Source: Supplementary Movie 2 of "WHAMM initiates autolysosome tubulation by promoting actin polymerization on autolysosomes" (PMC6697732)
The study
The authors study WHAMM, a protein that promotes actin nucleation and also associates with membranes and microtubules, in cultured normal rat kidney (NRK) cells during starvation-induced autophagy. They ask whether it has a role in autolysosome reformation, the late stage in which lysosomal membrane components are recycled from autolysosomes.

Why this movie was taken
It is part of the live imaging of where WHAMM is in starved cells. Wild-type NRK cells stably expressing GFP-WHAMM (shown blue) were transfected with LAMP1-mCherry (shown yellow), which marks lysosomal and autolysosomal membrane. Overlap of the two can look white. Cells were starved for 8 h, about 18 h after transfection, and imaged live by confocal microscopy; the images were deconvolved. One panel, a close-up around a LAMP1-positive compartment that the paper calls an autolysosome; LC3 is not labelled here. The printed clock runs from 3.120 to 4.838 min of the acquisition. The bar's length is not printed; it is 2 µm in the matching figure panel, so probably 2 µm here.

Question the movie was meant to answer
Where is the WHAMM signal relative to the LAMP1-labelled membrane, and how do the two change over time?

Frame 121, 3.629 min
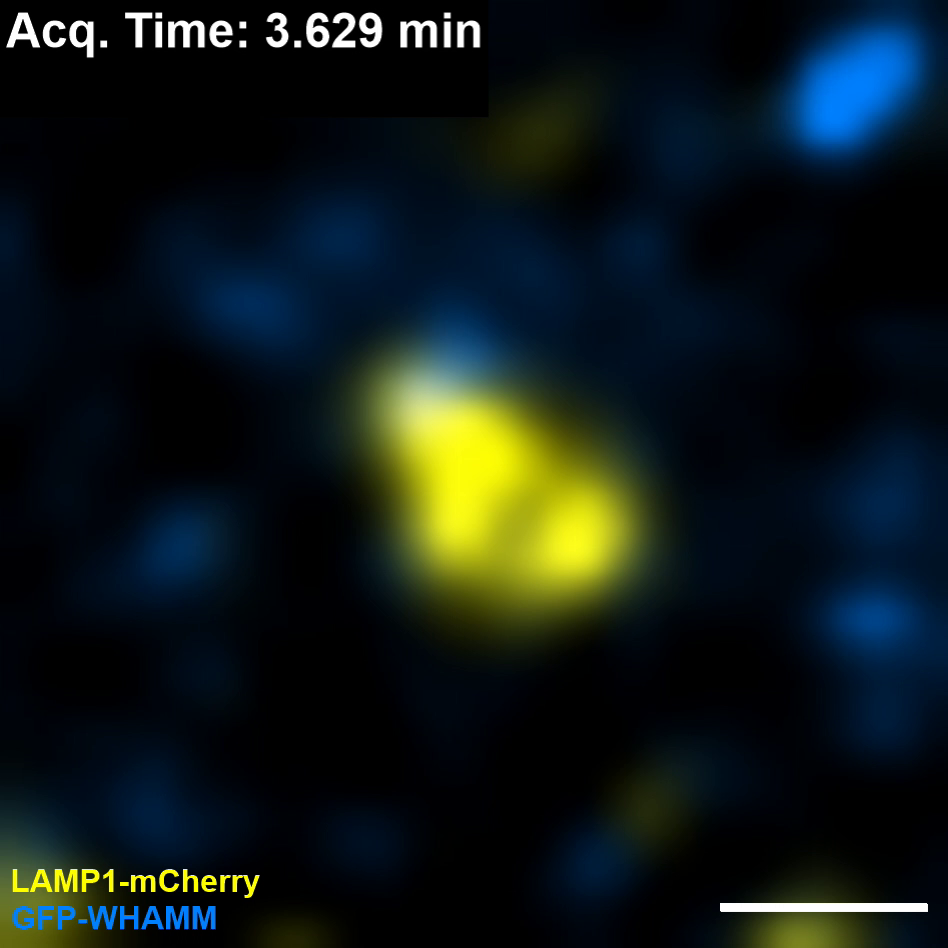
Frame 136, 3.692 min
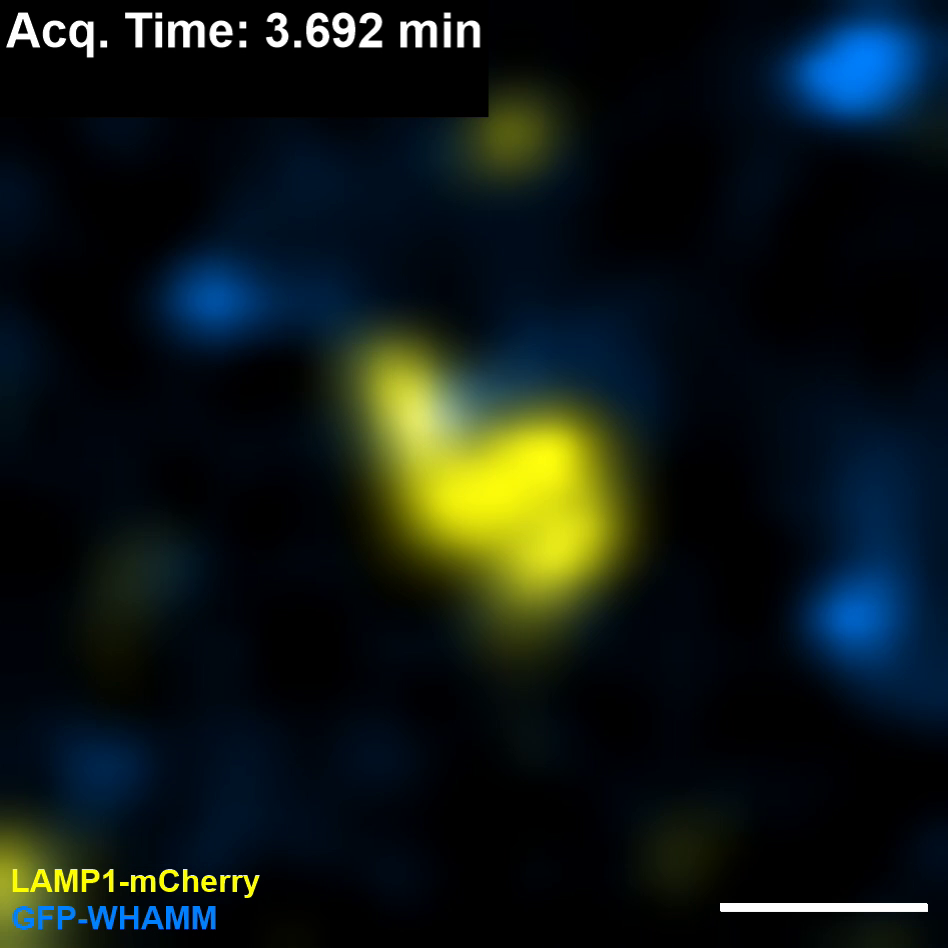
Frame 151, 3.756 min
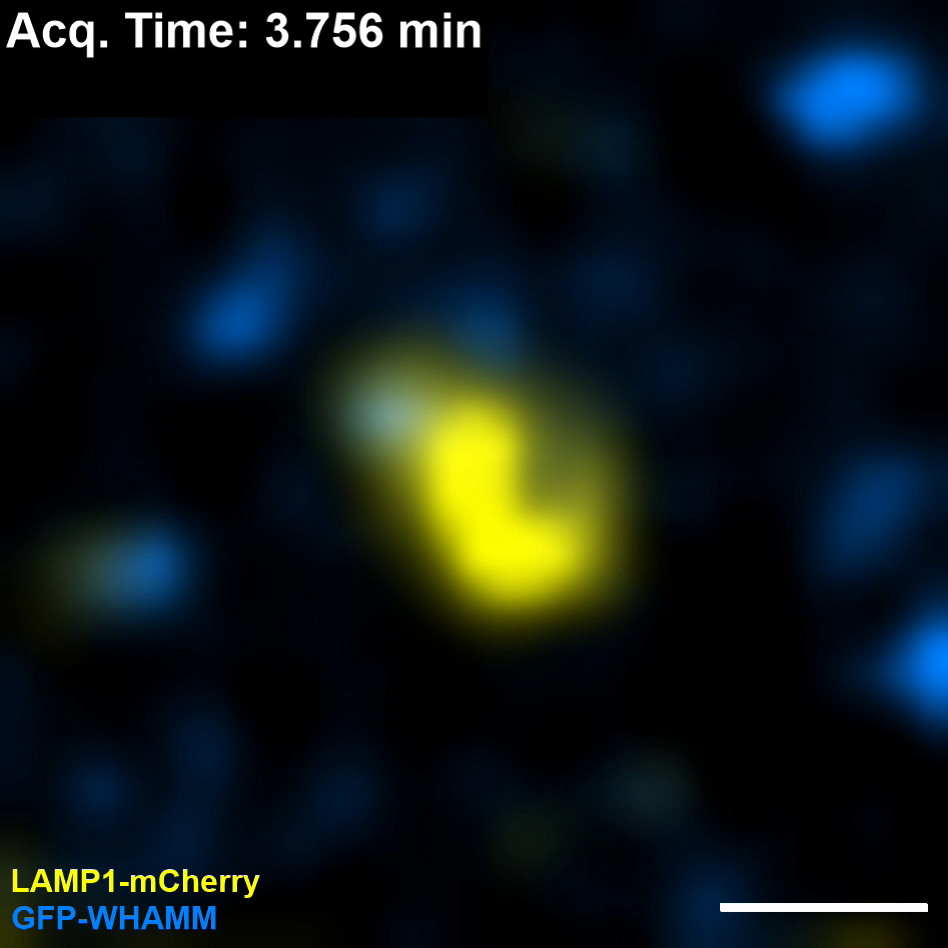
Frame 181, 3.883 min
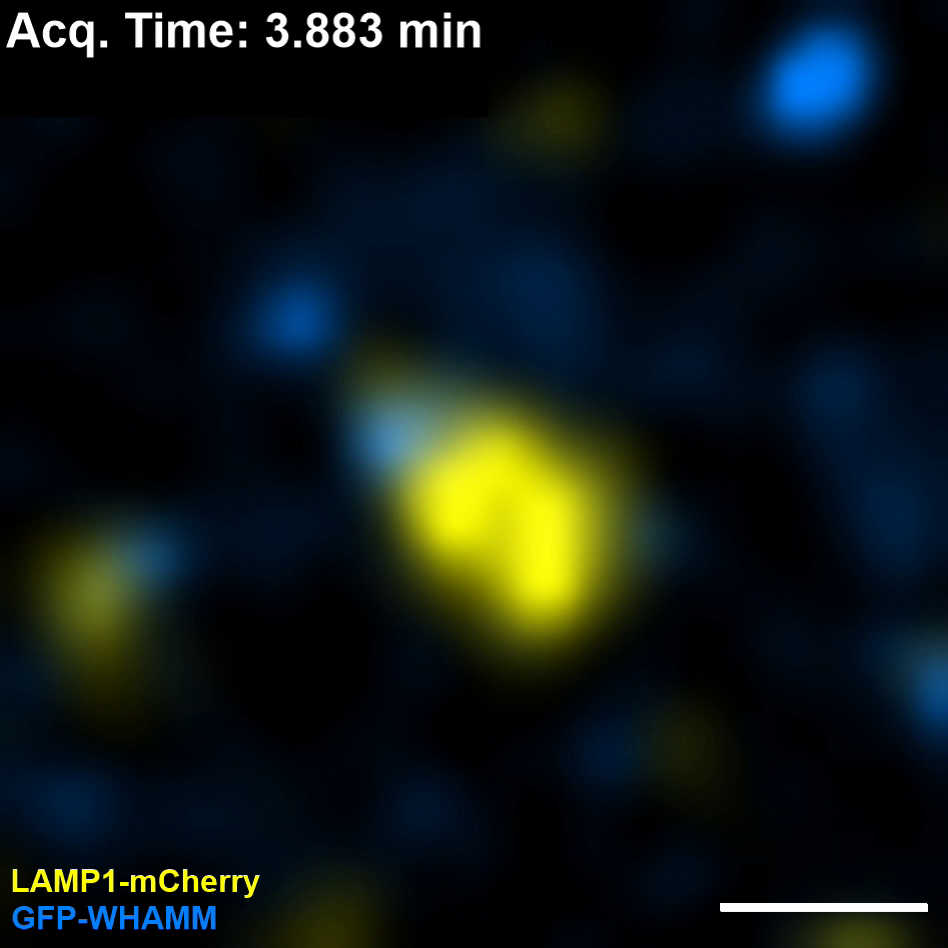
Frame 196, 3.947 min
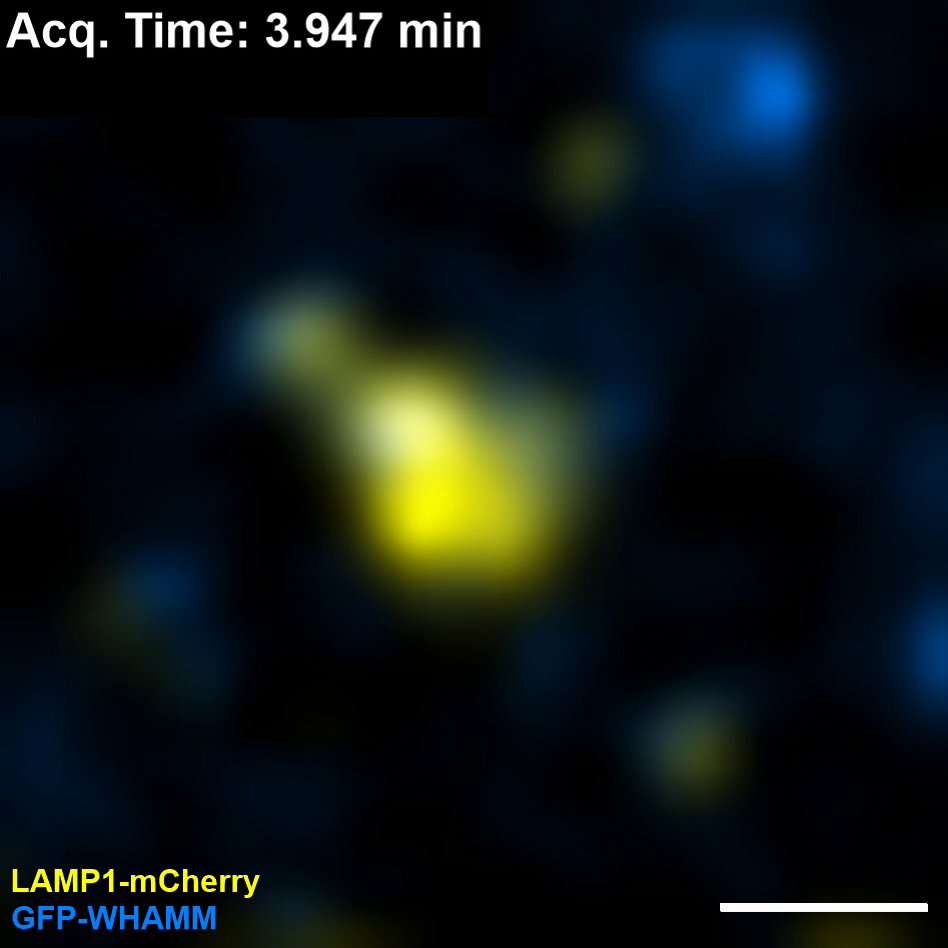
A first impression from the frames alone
The tip advances in one direction through the cell, with a pause, and the possible released fragment lies on its path. Seen: measured against the field, the outer LAMP1 end moves in one overall direction: bud at 3.502, finger at 3.692, knob at 3.947, knob slightly farther at 4.138. It then stays nearly still until about 4.456, and lies farther out at 4.520–4.647. The dim patch at 4.710 continues in about the same direction. By eye this is about 3 µm in a little over 70 s if the bar is 2 µm. The notes stress that the extension keeps its distance from the body, which hides this net movement. Inference: the apparent collapses at 3.756 and 3.883 may be poor visibility of one tip moving along a fixed track, probably a microtubule, with a stall in the middle. This gives modest support to the 4.710 patch being the same tip, but the cut was not seen.

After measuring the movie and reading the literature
Lysosomal bud advances mostly because the whole organelle moves
In this single filmed organelle the outer end of the lysosomal bud moves outward in steps, but about 60% of that net movement is the whole organelle shifting the same way, and the dim spot thought to be a pinched-off piece cannot be identified.

Missing tests come first. Microtubules and motors are unlabelled, there is one plane and one event, and a late-drift check failed. What drives the motion, and whether the tip was cut, cannot be decided.

What is seen, in 1 of 1 organelle: the outer LAMP1 end of the budding autolysosome moves from about 190 px at 3.50–3.88 min to 391 px at 4.52–4.65, nearly straight, with a near-pause at 4.14–4.46. The first reader's course is partly wrong: from the 3.502 bud to the 3.692 finger there is no advance. The tip stays within 174–219 px for 46 s, then steps about 106 px in one 3.8 s interval.

The body moves too. Its centre and rear edge each advance 124 px while tip–body distance grows by 78 px, so about 60% of the net movement is whole-organelle translation and 40% extension. At the large step the body supplies about 70 of 106 px. Coupling is loose: steps agree in sign in 8 of 18 intervals, and before 3.5 min the body wandered more than the tip.

The movie is a crop of Supplementary Movie 1 (match 0.934). Two windows without printed text show drift that slightly opposes the motion; the full-field value may be biased by text. Movie 1 also shows that after the tubule is lost from view the body continues outward until about 5.15 min, then returns (the return is not drift-corrected). Outward motion therefore did not need a visible tubule here. The direction is away from the WHAMM-dense centre; kinesin transport is inference.

The 4.710 patch does not strengthen the release story. It is dim, 45 px off the straight path, and cannot be followed; similar vesicles lie nearby, although a chance spot at a fixed place would be uncommon. The suggestion that the 3.756 'collapse' was dimming is supported; at 3.884 tip and body both step back.

At a 2 µm bar the tip moves about 2 µm (2.7 µm including the patch), but bars in Movies 1 and 2 and Fig. 4a suggest Movie 2's bar may be nearer 1 µm.

Fig. 4b shows part of this event (about 3.82–4.20 min) as a newly formed reformation tubule with WHAMM at its neck, without tracking in what I read. The nearest paper opened, PMC4823757, already contrasts transport and tubulation of NRK lysosomes and autolysosomes; tubule release and recoil are also known. What remains is a correction for one ordinary event: most of the tip's advance is the organelle travelling.

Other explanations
Rivals overlap as contributors, so the figures need not add to 100%.
1. First reader's version, one tip running along a fixed microtubule and leading the motion: about 15–20%. For: straight path, pause, large extension at 4.58; at 3.756 the tip outline persists at low threshold, so that 'collapse' is largely dimming. Against: no advance before 3.884; at 3.884 tip (-43 px) and body (-30 px) step back; most displacement is shared by the rear edge. Needs labelled microtubules: not available.
2. Stage or cell drift: under 5% (text-free windows).
3. Rotation or focus change: about 20% as a contributor, especially at 3.947. Needs a z-stack: not available.
4. Unrelated vesicle near the knob: about 10% for the whole sequence. For the 4.710 patch alone, released fragment, unrelated spot and (for the tip's loss) retraction are not separable. Similar vesicles lie to the left at Movie-1 (190,244) and (206,257) before 4.5 min; spot density gives about 2.8% per frame for a fixed 4-px disc, which favours a link, but the acceptance area was chosen afterwards.

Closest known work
Nearest opened paper: PMC4823757 (passages): NRK lysosomes and autolysosomes; kinesin carries small vesicles along tracks, whereas many large ones form tubes; in vitro tubulation about 140 nm/s, lysosome movement about 506 nm/s. Same: system, transport versus tubulation. Differs: here one organelle appears to do both, with no motor or track label. Left as new: only the division of this one event into about 60% translation and 40% extension.
PMC4585463 (passages): in control U2OS cells a LAMP1 tubule forms and buds off after about 30 s; with VPS34 inhibited it springs back. Same time scale and possible outcomes; differs in cell and treatment.
PMC12459091 (passages): damaged-lysosome tubules elongate toward microtubule plus ends and are retracted by dynein; differs in trigger and labelled tracks.
PMC9452499, PMC9845747 (abstracts only): bidirectional, stop-and-go organelle motion.
PMC6697732 (passages): the source.

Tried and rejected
Finding Movie 2 in Movie 1 first failed (a check empty; checks weak false matches), then succeeded. Neighbour linking gave only 1–6 tracks near the target, with scattered displacements of about 50–155 px including some to the right. Large-object tracks (net medians 16–42 px, 90th percentiles 71–129) are withdrawn as a ranking: many have zero displacement and the LAMP1-dense centre in a check falls at the printed label (76,733), so label text probably contaminated them and the full-field drift. The target was also not linked in the 55–73 window. The patch could not be followed; a spot at Movie-1 (198,248) at 4.836 is seen once. Late-drift check errored and is not used.

